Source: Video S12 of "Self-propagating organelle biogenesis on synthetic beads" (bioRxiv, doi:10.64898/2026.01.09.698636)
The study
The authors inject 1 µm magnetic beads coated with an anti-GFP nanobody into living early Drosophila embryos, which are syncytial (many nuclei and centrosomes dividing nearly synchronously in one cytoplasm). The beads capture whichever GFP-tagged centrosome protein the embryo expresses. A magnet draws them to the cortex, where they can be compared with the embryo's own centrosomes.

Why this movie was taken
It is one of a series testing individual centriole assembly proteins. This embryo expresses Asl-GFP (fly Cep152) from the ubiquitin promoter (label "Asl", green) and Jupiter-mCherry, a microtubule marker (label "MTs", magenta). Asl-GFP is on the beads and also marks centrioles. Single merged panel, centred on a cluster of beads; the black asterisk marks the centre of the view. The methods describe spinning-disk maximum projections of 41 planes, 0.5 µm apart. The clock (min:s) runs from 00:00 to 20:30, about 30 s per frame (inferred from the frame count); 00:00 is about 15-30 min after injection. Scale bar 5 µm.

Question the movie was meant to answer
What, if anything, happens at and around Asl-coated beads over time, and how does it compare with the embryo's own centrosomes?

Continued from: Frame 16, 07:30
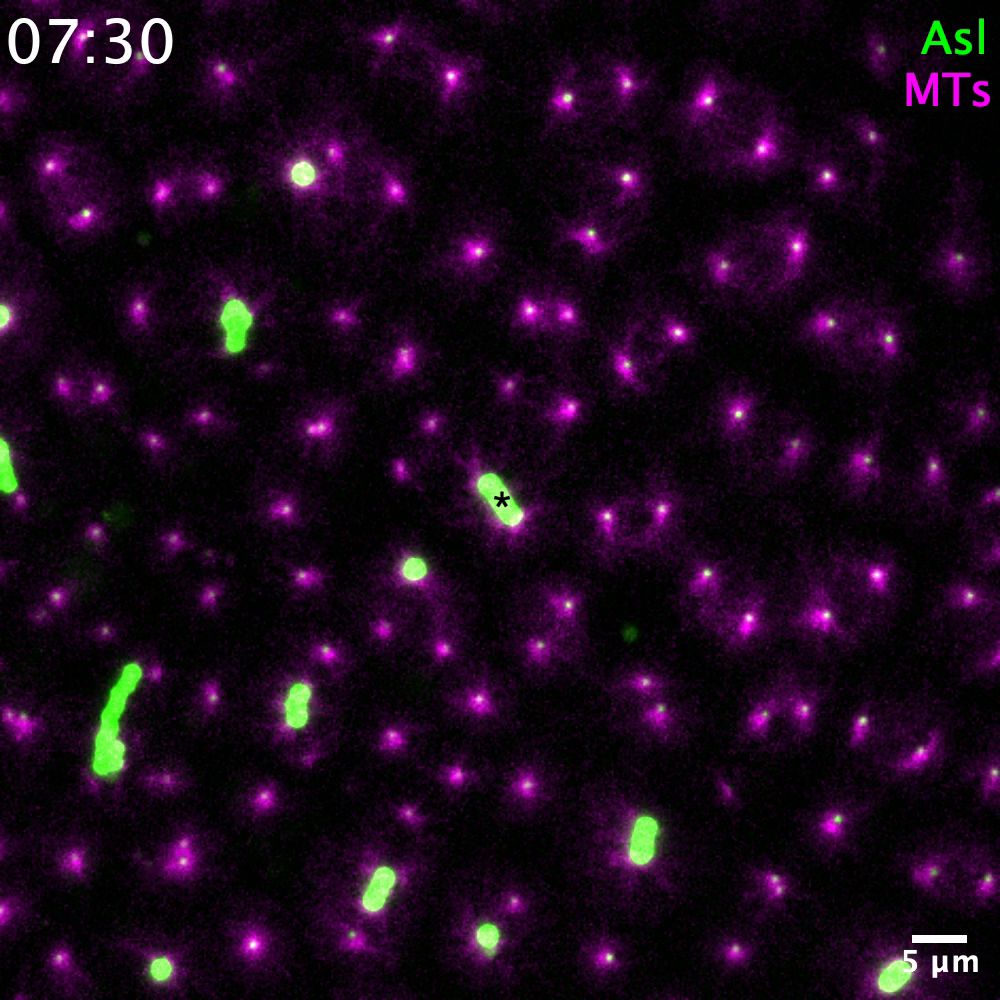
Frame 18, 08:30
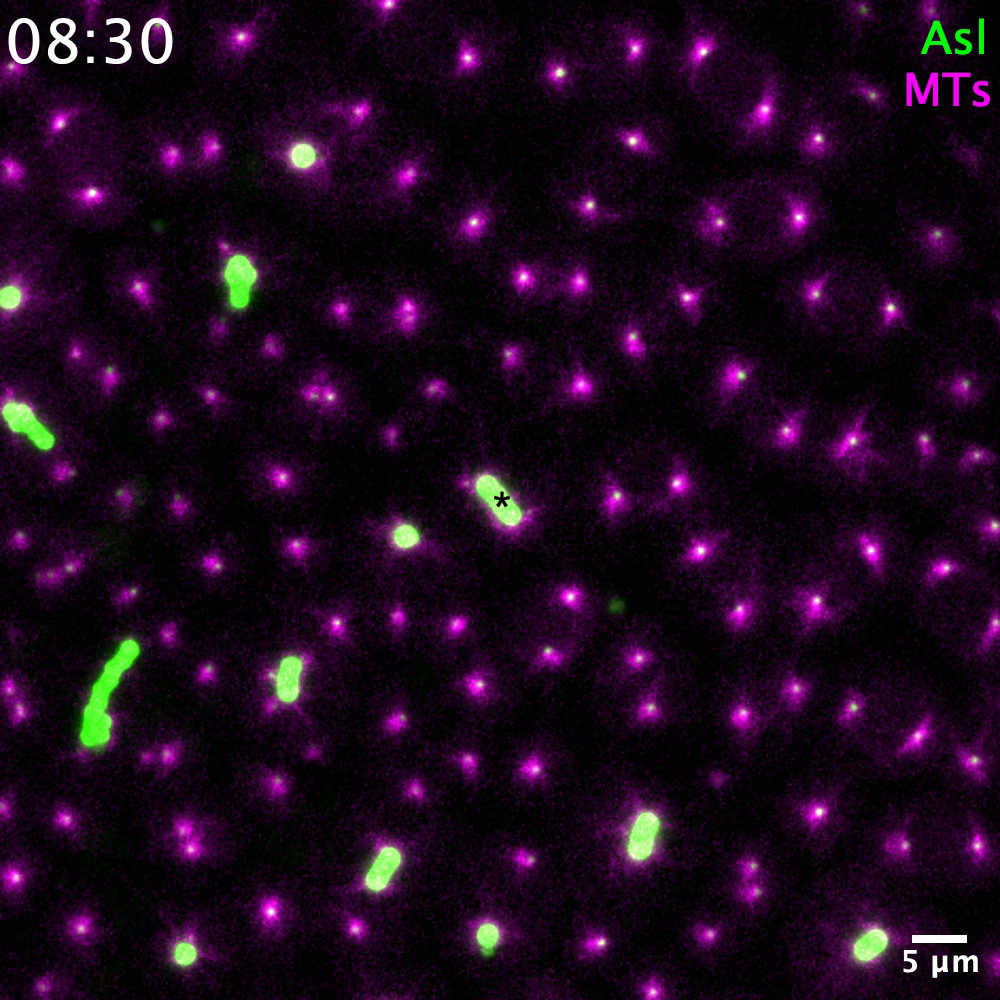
The embryo is still in early interphase, and its centrosomes are separating more slowly. Pairs flanking nuclei widen by only about 0.5-1.5 µm over the minute, to roughly 6-8 µm, consistent with nearing opposite sides of the nuclear envelope. A few free asters resolve into two close points, one pair opening to about 2.5 µm, so disengagement or separation can also proceed without an obvious nucleus.

The beads now show the key event: new Asl points grow out of their surfaces. The central chain's outline is smooth at 07:30, bulges slightly at both ends at 08:00, and by 08:30 carries an Asl point with its own microtubules almost 1 µm out at each end. No aster approaches these sites beforehand. The nearby short chain sprouts two points the same way, one on its flank and one beside its lower end. This is what assembly on the Asl surface should look like, in the phase when centrioles normally duplicate, and it weakens chance capture, although a centriole hidden in the bright coat cannot be excluded.

Earlier foci draw further away, partly through cytoplasmic drift. The longest chain remains mostly bare.

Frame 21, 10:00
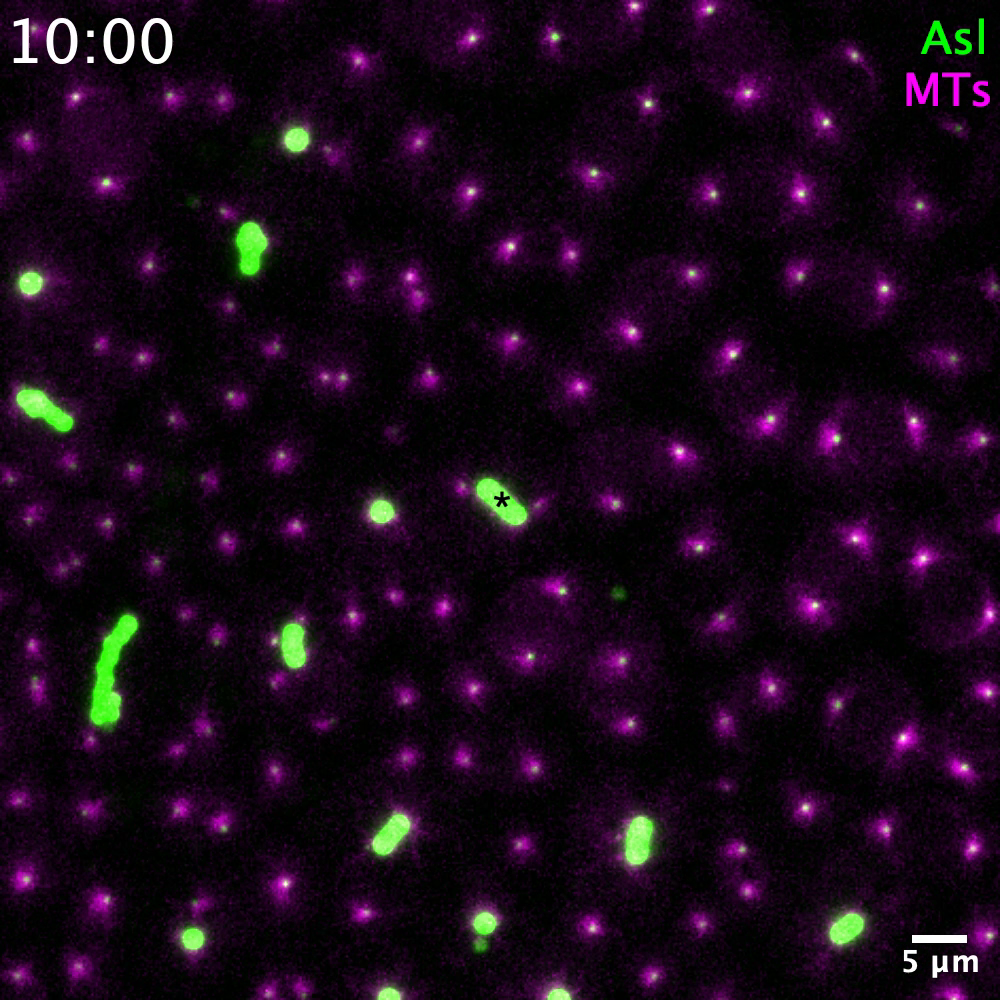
The embryo appears to be entering mitosis again, about 8.5 minutes after the last nuclear entry of Jupiter, which fits a rapid syncytial cycle. Nuclear centrosome pairs reach about 7-8 µm apart and their long rays fade into compact asters. Jupiter haze then appears in the nucleus below the central chain by 09:30 and in several others by 10:00, so envelopes are probably becoming permeable, slightly out of step.

Free asters shrink too, showing clearer Asl points, while some pairs still widen from about 2 to nearly 4 µm without an obvious nucleus.

Most beads lose their close-fitting microtubule halos simultaneously, so this activity again follows the cell cycle. The Asl points that emerged this interphase stay: one at each end of the central chain, now 1.2-1.4 µm out, the flank and lower points on the nearby short chain, and a third appearing at that chain's upper end. They probably are nascent centrioles. One difference from normal daughters stands out: those lack Asl until they leave their mothers after mitosis (PMC4046630), and the nuclear centrosomes here show single Asl dots, whereas bead-side points are Asl-positive while still attached, perhaps because the coat supplies it.

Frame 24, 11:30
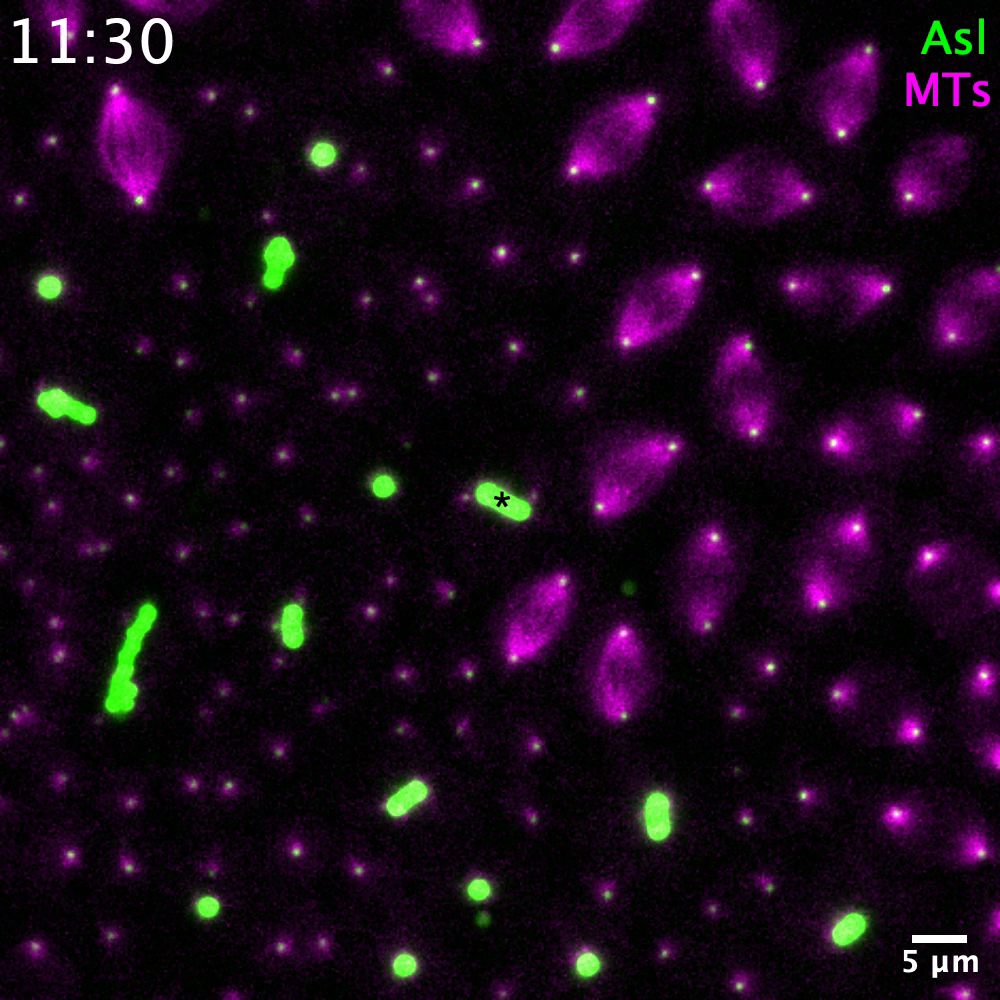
The embryo re-enters mitosis as a wave. The nucleus among the beads fills with microtubules by 10:30, many others have bipolar spindles about 8-10 µm long by 11:30, and those farthest from the beads still show mostly haze between compact asters. In other fly embryos, such staggering reflects Cdk1 activity spreading through shared cytoplasm.

The early nucleus is a useful control: it builds a full spindle amid beads and free asters. Bead-rich cytoplasm can therefore support spindle assembly, strengthening the idea that the free asters mainly lack chromatin. Around it, they shrink to single or paired Asl points with little microtubule signal.

Bead halos stay weak, yet small foci remain beside both ends of the central chain, and the nearby short chain keeps its Asl-positive flank point. Their staying put through mitotic entry fits engaged daughter centrioles awaiting release, although trapped centrioles would look the same. No new release is visible.

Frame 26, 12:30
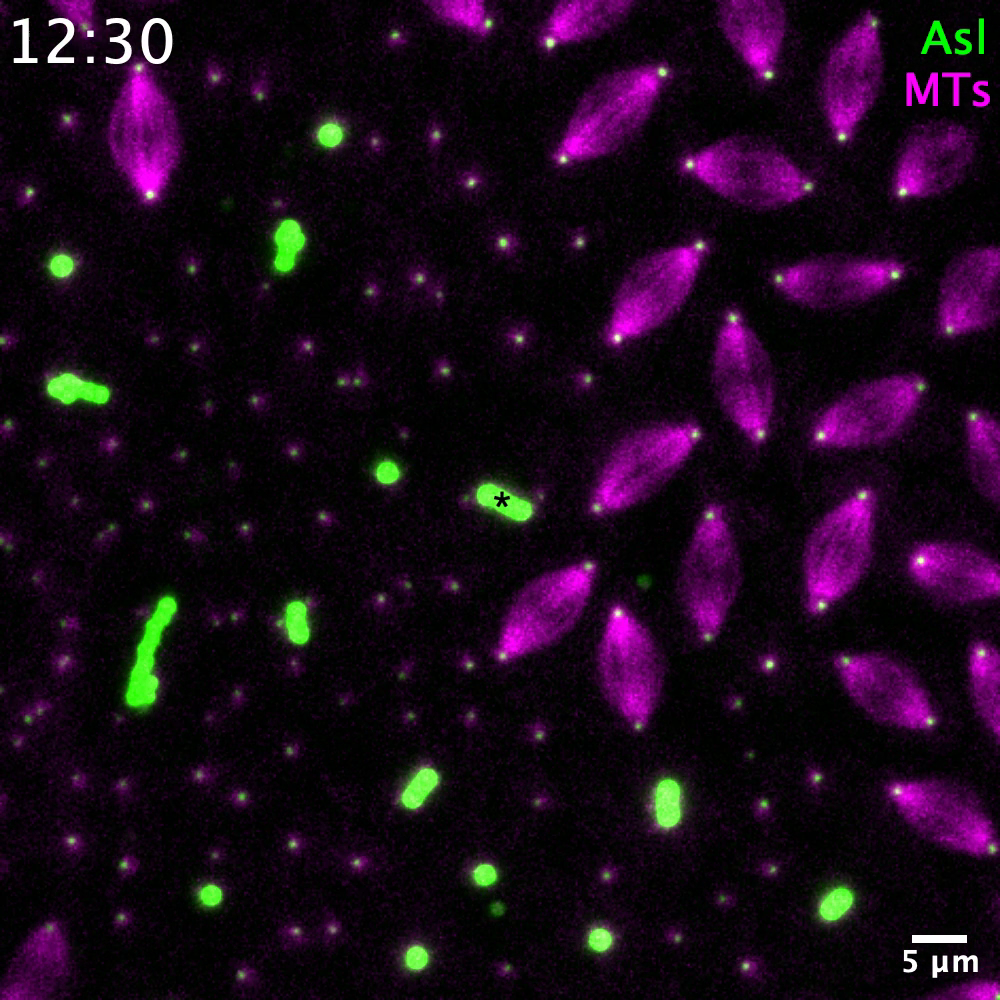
The mitotic wave has swept across the field, and the spindles are maturing through prometaphase, probably toward metaphase. The lagging nuclei farthest from the beads go from haze between compact asters to filled spindles by 12:00, then reach about 9.5-10 µm by 12:30. Spindles formed earlier lengthen from roughly 8-9.5 to 10.5-12 µm. The earliest nucleus, among the beads, gains only about 1.5 µm, so later spindles are catching up, as if all approach a common steady-state length. Lengthwise bundles appear in several, probably including kinetochore fibres.

A second nucleus in bead-rich cytoplasm also forms a spindle, strengthening the control for chromatin-driven assembly. Free asters around it fade further, many to little more than Asl points.

The Asl beads stay mitotically weak: no spindle recruits the central chain as a pole, despite one forming a few micrometres away. The microtubules on its end foci dim but their Asl points stay 1-1.5 µm from the surface, as do the points on the nearby short chain. Microtubule activity is therefore lost while the structures persist, consistent with their staying attached until mitotic exit.

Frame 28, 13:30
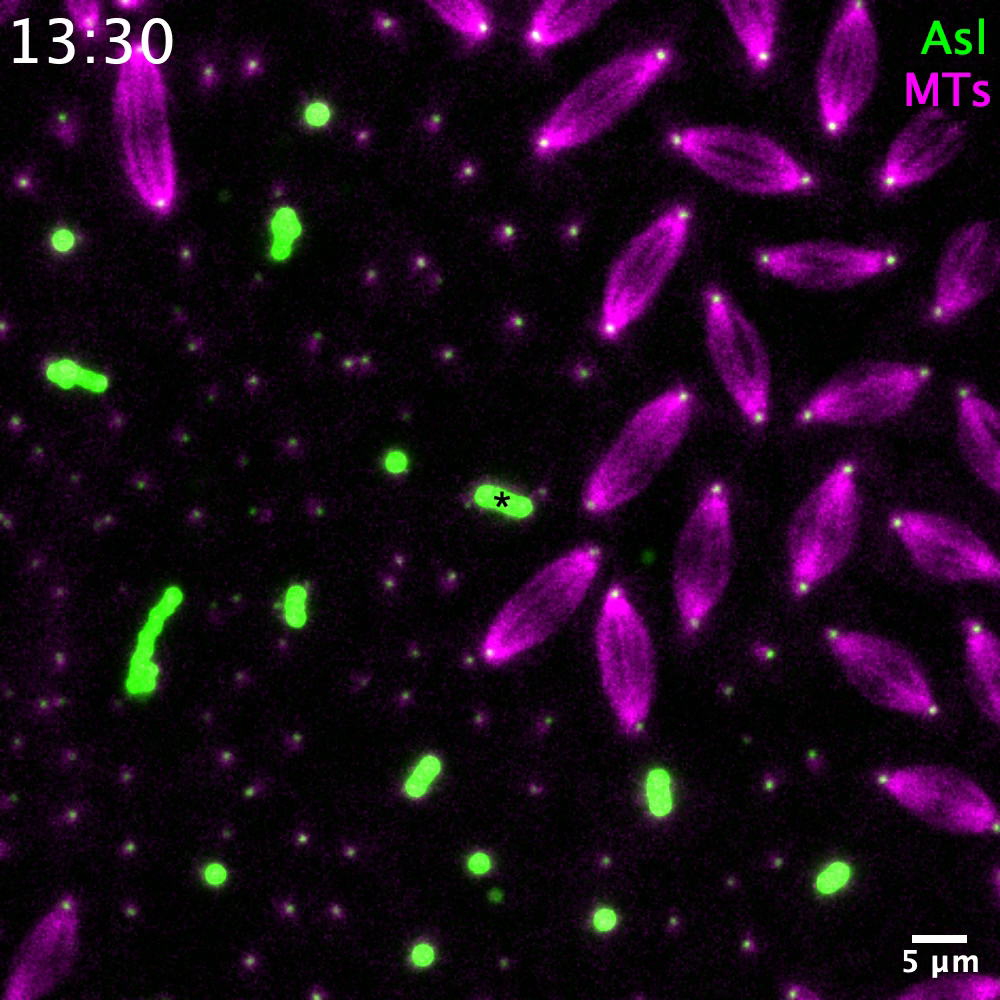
The leading spindles are probably passing from metaphase into early anaphase. The early spindle among the beads lengthens fastest, from about 11.5 to 12.5 to 14 µm, narrowing into separate lengthwise bundles. Those beside the central chain reach about 13 µm, while many farther away gain only about 1 µm, to roughly 12 µm. So the apparent convergence at 12:30 was temporary: early spindles had nearly plateaued and now elongate first, as if mitotic exit follows the same wave as entry. Darker lengthwise channels open inside several spindles, perhaps as spindle microtubules sort into kinetochore and overlap bundles; without labelled chromosomes, their separation cannot be confirmed.

Free asters remain mostly Asl points with small microtubule halos, without the clear regrowth seen at the last exit.

The Asl beads also wait. The central chain keeps an Asl point at each end, about 0.8 and 1.5 µm from its surface, and the nearby short chain keeps three, at its flank, upper end and lower end. All have stayed within 1-2 µm since before mitosis, which fits engaged daughters, but the release test is still to come.

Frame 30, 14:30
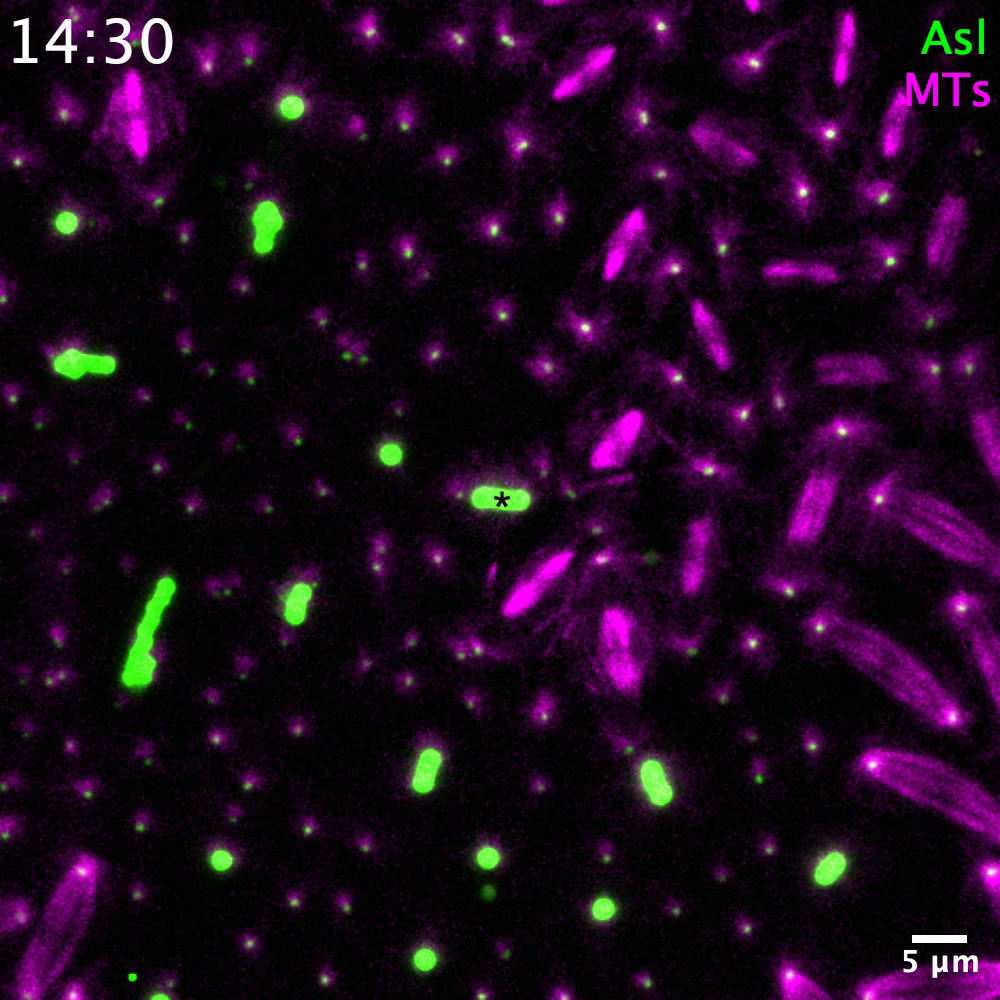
The embryo exits mitosis as a wave matching its entry. The early spindle among the beads has already come apart by 14:00, when those beside the central chain are still about 15-16 µm long; these follow by 14:30, leaving central spindles about 6-8 µm long and centrosomes detached from them in regrowing asters. The lagging spindles reach about 15 µm only at 14:30 and keep their poles attached. Fading of the pole-proximal bundles while the midzones persist fits telophase in the leaders, as falling Cdk1 activity probably lets spindles disassemble and asters expand.

Free asters recover most near the disassembling spindles and remain smaller near the lagging ones, so the exit signal appears staggered, though local tubulin release could contribute.

Asl beads reactivate unevenly. The central chain regains microtubules at both ends, nearby short chains gain tufts, the longest chain recovers little, and several single beads stay nearly bare. The Asl point beside one end of the central chain, held near 1.4 µm through mitosis, now stands about 2.4 µm from the surface, and the one at the other end goes from about 0.7 to 1.1 µm, so release is probably beginning.

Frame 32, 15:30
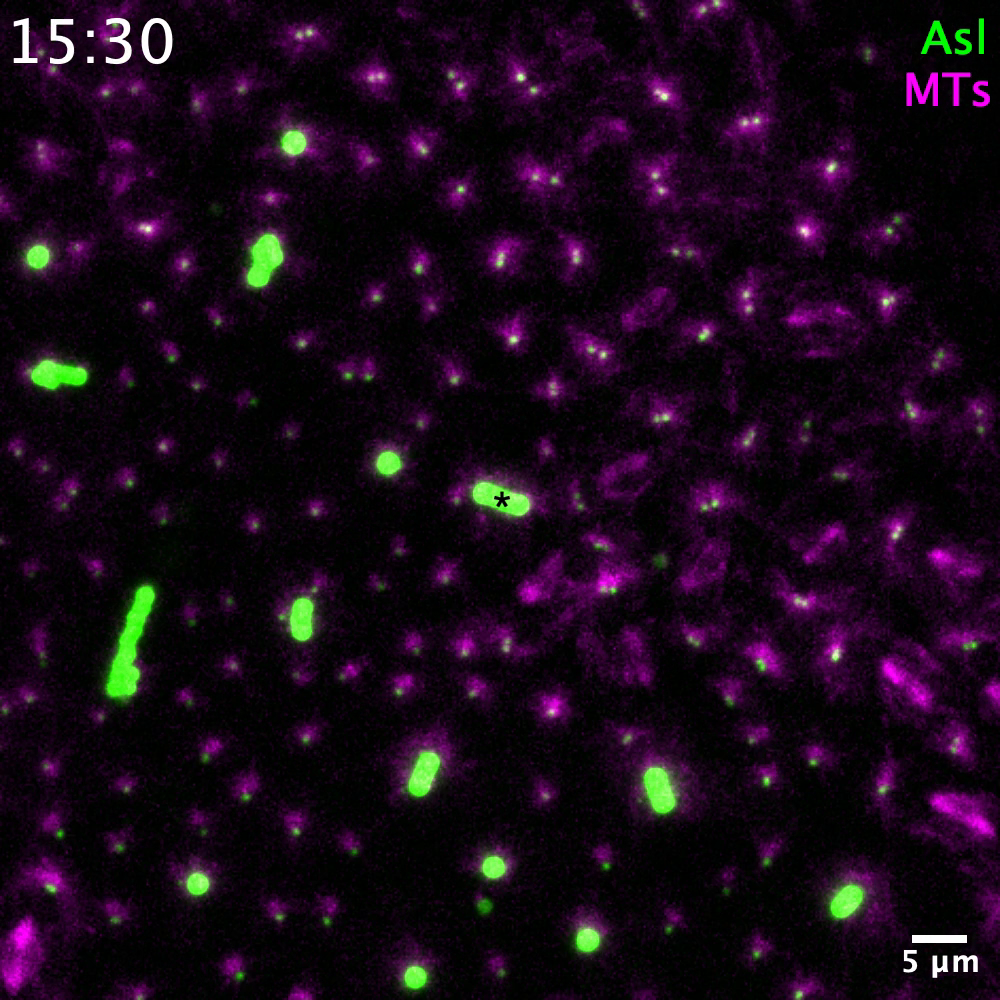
The centrosomes split almost together as the embryo completes telophase. Nuclear centrosomes mostly show one Asl dot at 14:30, a few elongate or double by 15:00, and nearly all resolve into pairs about 1-1.5 µm apart by 15:30. Central spindles beside the beads thin into faint, partly hollow remnants, while lagging spindles pass abruptly from full length to short bright midzones and still retain them, so the exit wave persists. A few free asters show pairs too, but most still look single.

The beads pass the release test. The Asl point beside one end of the central chain draws away from about 2.4 to 4.5 µm, opposite to the drift of many neighbours, while the one at the other end only starts, from 1.1 to 1.6 µm. The point below the nearby short chain goes from about 2 to 3 µm, and its flank and upper points have just begun to move. These same points emerged in the last interphase and stayed through mitosis, so their release at disengagement strongly favours centrioles made at the beads. Halos also return around several single beads and chains; the longest chain stays nearly bare.

